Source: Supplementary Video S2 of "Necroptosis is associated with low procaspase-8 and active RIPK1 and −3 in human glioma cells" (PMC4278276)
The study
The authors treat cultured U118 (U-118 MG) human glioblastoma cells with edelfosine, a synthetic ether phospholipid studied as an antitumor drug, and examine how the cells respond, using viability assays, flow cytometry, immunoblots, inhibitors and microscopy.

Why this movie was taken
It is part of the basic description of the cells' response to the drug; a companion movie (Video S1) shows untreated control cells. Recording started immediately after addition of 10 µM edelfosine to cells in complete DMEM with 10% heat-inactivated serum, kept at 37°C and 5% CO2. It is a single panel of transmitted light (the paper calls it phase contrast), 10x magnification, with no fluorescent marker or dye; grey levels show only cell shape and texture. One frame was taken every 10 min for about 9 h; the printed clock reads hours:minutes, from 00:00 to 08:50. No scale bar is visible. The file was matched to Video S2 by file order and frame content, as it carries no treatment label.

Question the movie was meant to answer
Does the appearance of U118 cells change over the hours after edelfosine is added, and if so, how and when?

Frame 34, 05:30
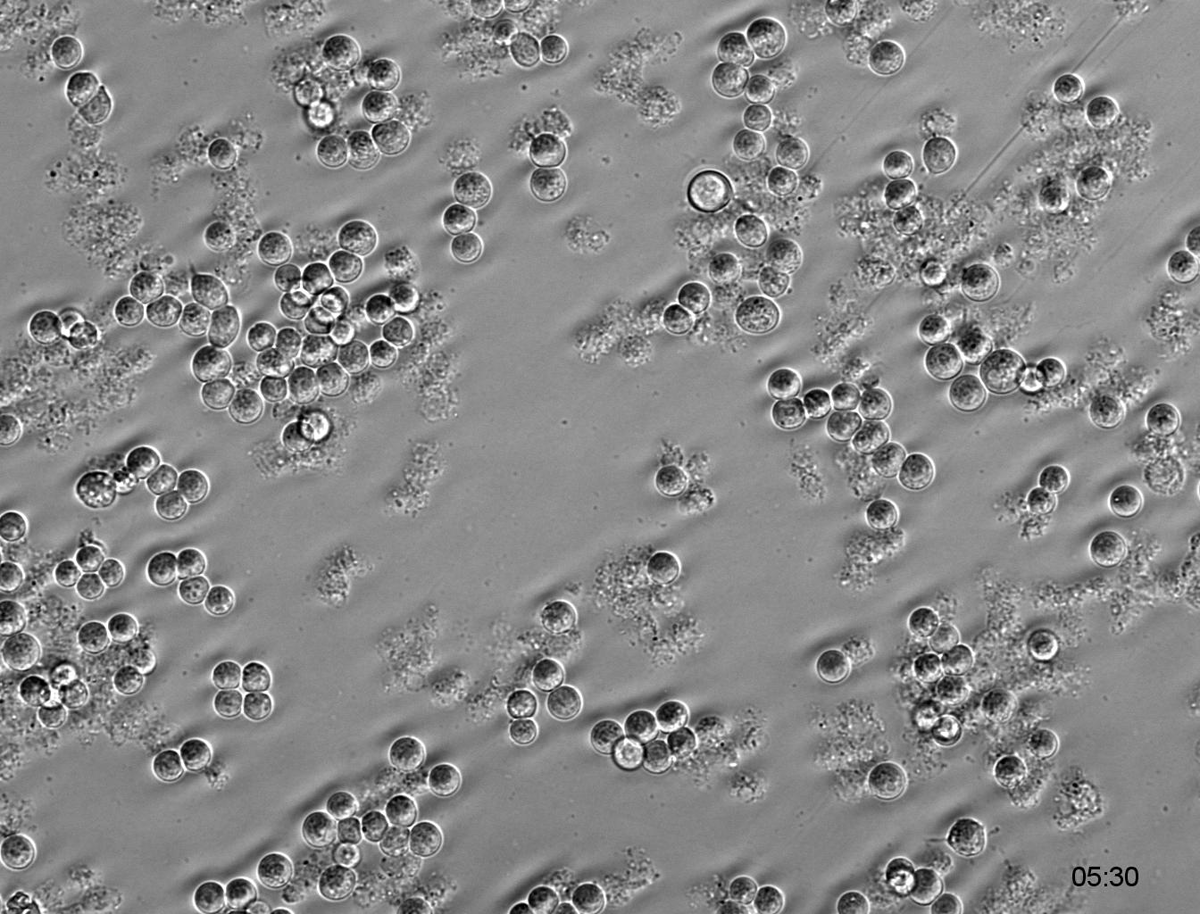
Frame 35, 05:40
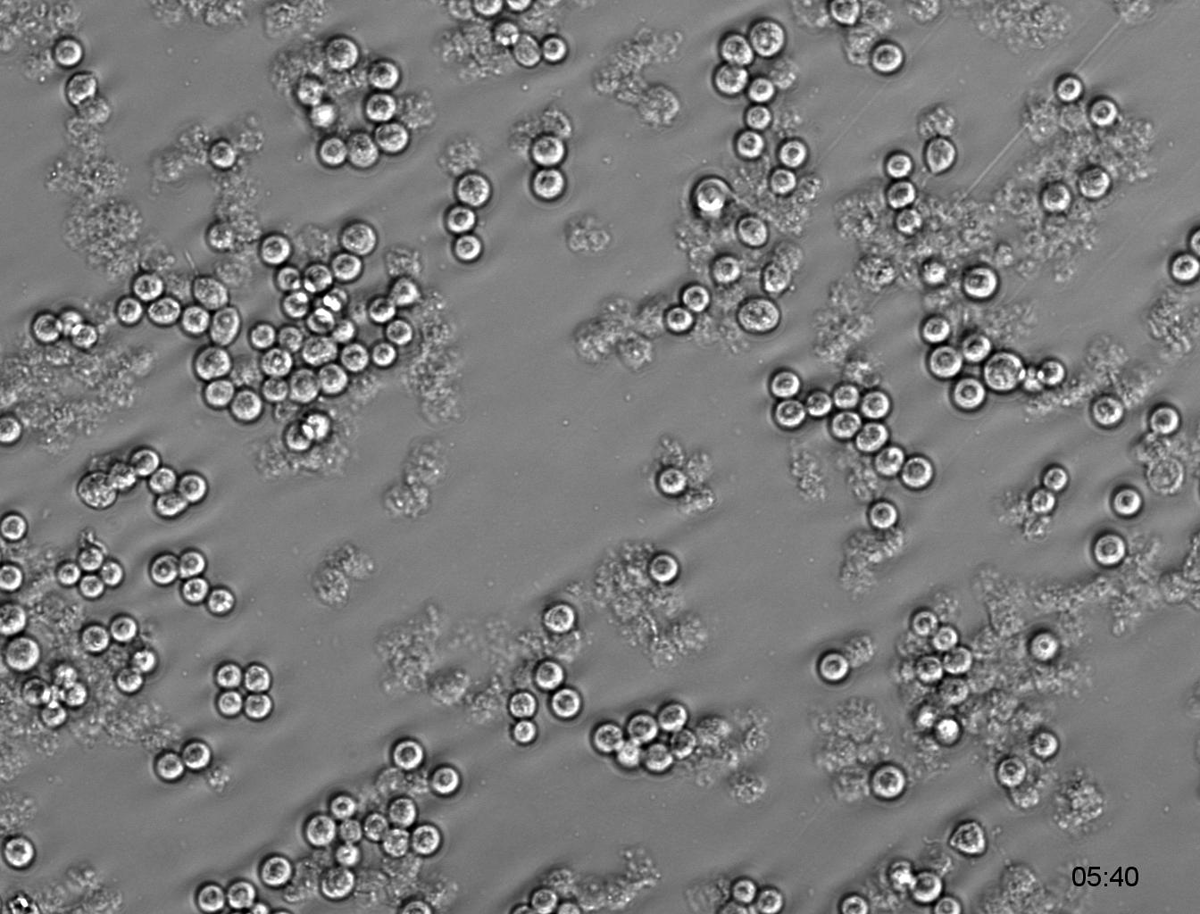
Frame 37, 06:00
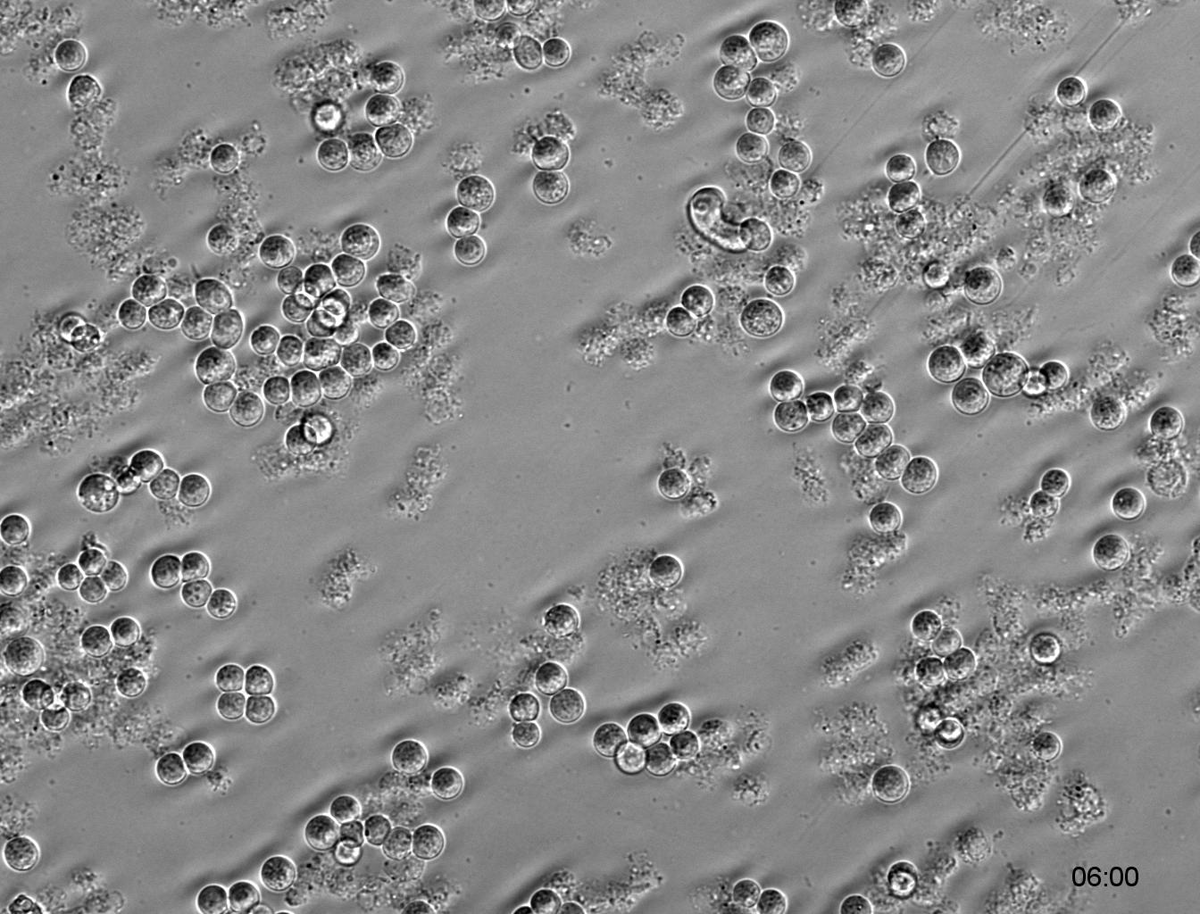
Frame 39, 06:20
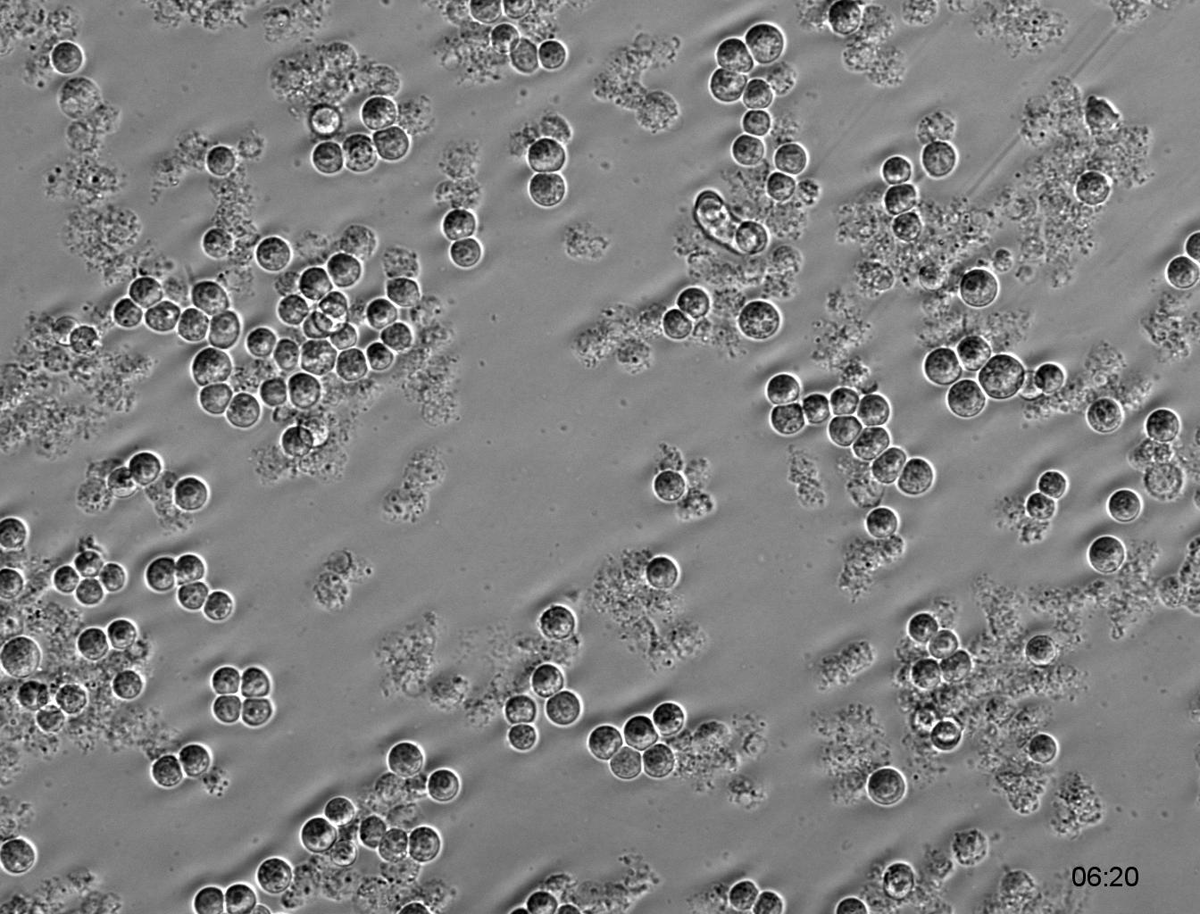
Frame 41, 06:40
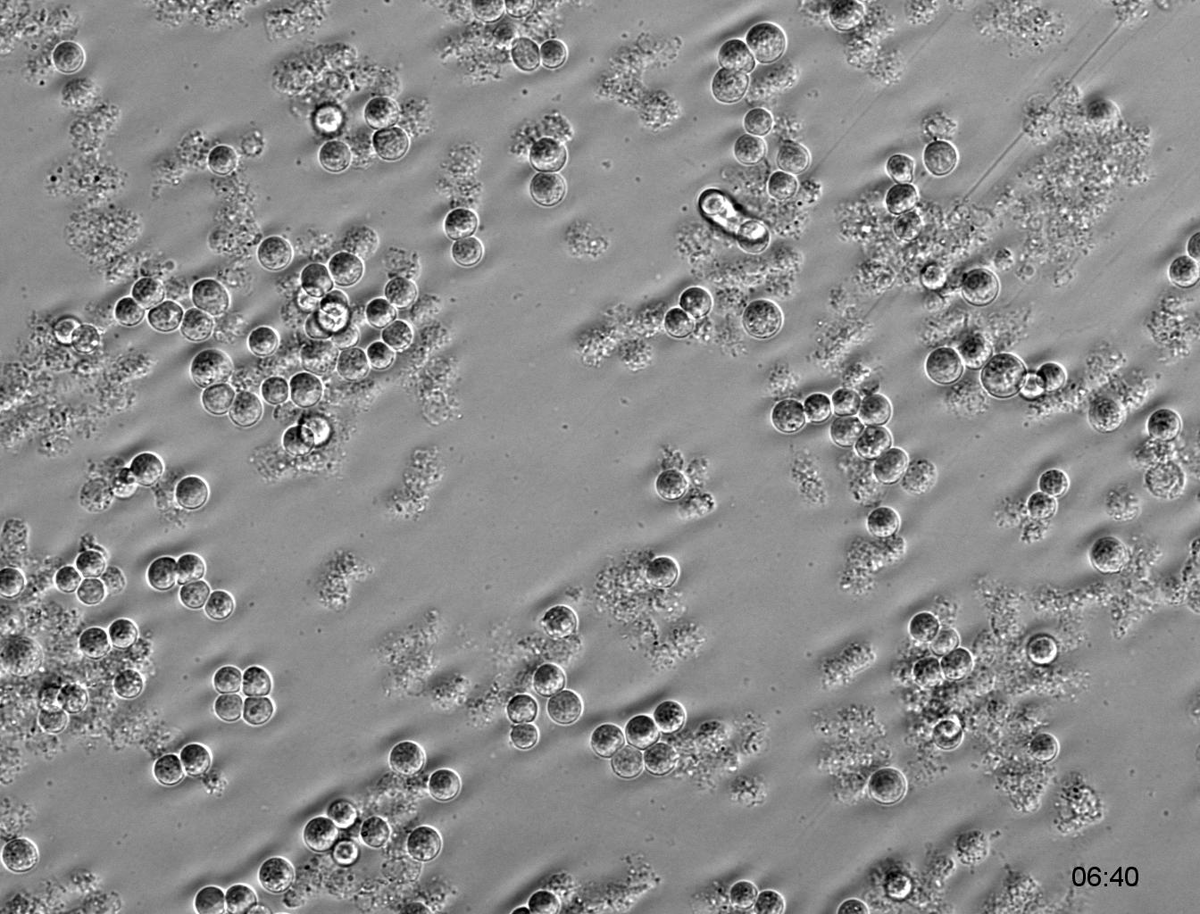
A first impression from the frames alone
The initially best-spread cell rounds, then becomes a rod, a hook and a lumpy body, with a rounded cap that swells, subsides and returns at one end. Seen: the cell spreads, domes and is a refractile sphere by 05:30. It is a narrow bent body by 06:00, straight by 06:40, curved around a neighbour by 07:10, compact by 08:10, capped again by 08:30 and curved at 08:50. It keeps a sharp, highly refractile boundary while hundreds of neighbours become ghosts. Inference: this looks like active cortex and cytoplasm flow in a non-adherent cell, possibly a stable-bleb or amoeboid state or circus-type rotating blebs known from other rounded cells. A failing cortex is the more cautious alternative, and wrapping around a neighbour also makes a cell-in-cell attempt worth excluding. The notes treat the deformation as damage; a surviving contractile state is an equally open reading.

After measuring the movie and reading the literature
One drug-treated cell writhes while its neighbours burst
In one movie of brain-tumour cells bursting under the drug edelfosine, a single broad flat cell pulls into a ball and then, for over three hours, becomes a bending rod with a clear cap at one end without visibly bursting, whereas a second cell that bent briefly burst about an hour later.

What cannot be tested comes first. There is one such cell in one treated movie, with no viability dye, actin or myosin label, inhibitor or fast imaging. Its shape changes are seen; their cause and its survival are not.

The first reader saw something real. The broadest, flattest cell withdraws its margin from about 02:00, domes, and by 05:30 is a smooth sphere. By 06:00 it is a bent body twice as long as wide, by 06:40 a nearly straight rod (aspect ratio 2.5), by 07:10 a hook around a neighbour, by 08:10 a compact lump, and by 08:30-08:50 a bent body with a clear, granule-free cap. This holds when only frames of similar focus are compared; focus jumps several times and the last frame is a duplicate.

Simple geometry fails as an explanation. A rod that narrow seen end-on could not make the wide disc of 05:30. The neighbour is seen as a separate sphere, though the automatic fit recovered it in only 8 of 15 frames; the tail slides across it and withdraws, and it later lyses alone. The cap's story is weaker. When it 'subsides', a ring of similar size lies inside the same end, so it may have tilted. It looks larger at 08:40 than 08:30 by eye, but the circle fit did not confirm that.

A detached, sealed cell with a contractile cortex and surface to spare could behave this way: excess surface after rounding and single large blebs are both known. Estimated volume in the straight frames is close to that of the sphere, though modest later swelling is not excluded. I put contraction at about even odds.

The strongest evidence against reading this as survival is a second cell. It bends at 01:40, is constricted at 01:50, hourglass-shaped at 02:00, round at 02:10 and lysed by 03:00. The paper prints it in the lower strip of Figure 1B as explosive death. So the one other clearly bending cell died. The target differs by lasting over three hours; Figure 1B's 600-minute panel shows it still refractile, but that time lies beyond the movie's clock. Dozens of ordinary round cells were also unlysed at 08:50, so remaining intact is not distinctive.

In the untreated movie no rod or hook appeared in the frames viewed. The text passages read do not discuss these shapes.

I judge it a striking single case of a known kind of shape change, of undecided cause and fate. A viability dye and a myosin inhibitor across several fields would decide.

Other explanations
1. Passive failure of a damaged cortex, about 25%. For: the drug acts on membranes; the other bending cell lysed within about 1 h; modest swelling not excluded. Against: repeated reversals and a retained edge for 3 h 20 min.
2. Apoptotic contraction and blebbing, about 15%. For: growing refractility and lumpiness after 06:30; the paper finds a minor apoptotic fraction. Against: one large cap rather than many small blebs, no fragmentation by 08:50. Overlaps the best explanation, since it too needs myosin.
3. Other, including a different or polyploid cell type, about 10%: flat habit and prominent nucleus are atypical from frame 1.
4. Rigid body tipping: excluded. A rod about 34 px wide end-on cannot give the 44 px disc of frame 34, and the body bends.
5. Two overlapping cells as the source of the rod: not supported. The only close partner is seen separately (radius 16 px in 8 of 15 fits). Overlap does explain the ring at the tail in frames 41-47.
6. Cell-in-cell: not supported. The neighbour stays put and the tail withdraws.
7. Focus artefact: cannot produce the shape sequence at matched focus; can alter cap contrast.

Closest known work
PMC4328143 (opened, passages) is nearest: zebrafish progenitors become stable-bleb cells with one large spherical front when serum/LPA or confinement raises cortical contractility; they do not migrate on 2D adhesive substrates. Same: polarised body with one big blunt cap, in serum. Differs: invariant pear shape, myosin and flow measured, embryo cells, no lethal drug.
PMC4807848 (opened, passages): rounding cells store several-fold excess surface. Same: spread-to-round transition. Differs: chemical detachment of cultured cells in 30-60 s, no hook, no drug.
PMC1366569 (tried, unavailable; title only): shape oscillations from cortical actomyosin breakage. A lead, not a test.
PMC4522647, PMC8253594 (abstracts only): leader blebs in confined cancer cells. PMC8087448 (abstract only): ROCK1 cleavage drives apoptotic contraction and blebbing. PMC11542918 (abstract only): giant vacuole and survival in detached cells; different shape.
Searches on edelfosine/alkylphospholipids with rounding or blebbing gave no match. Left as new: only the setting, one cell doing this during edelfosine-induced lysis.

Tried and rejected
Automatic search for large saturated blobs found none in either movie, including the visible target, so it failed its positive control and is not counted. Automatic circle fit: neighbour radius 16 px in 8 of 15 frames, wrong edge in 7; at the capped end it gave radii 9-17 px and did not confirm cap growth. A cell near x 140, y 470 turns irregular only in the last two frames while overlapping another; not counted. A beaded cell near x 870, y 290 loses its small blebs and becomes a sphere; not the same event.

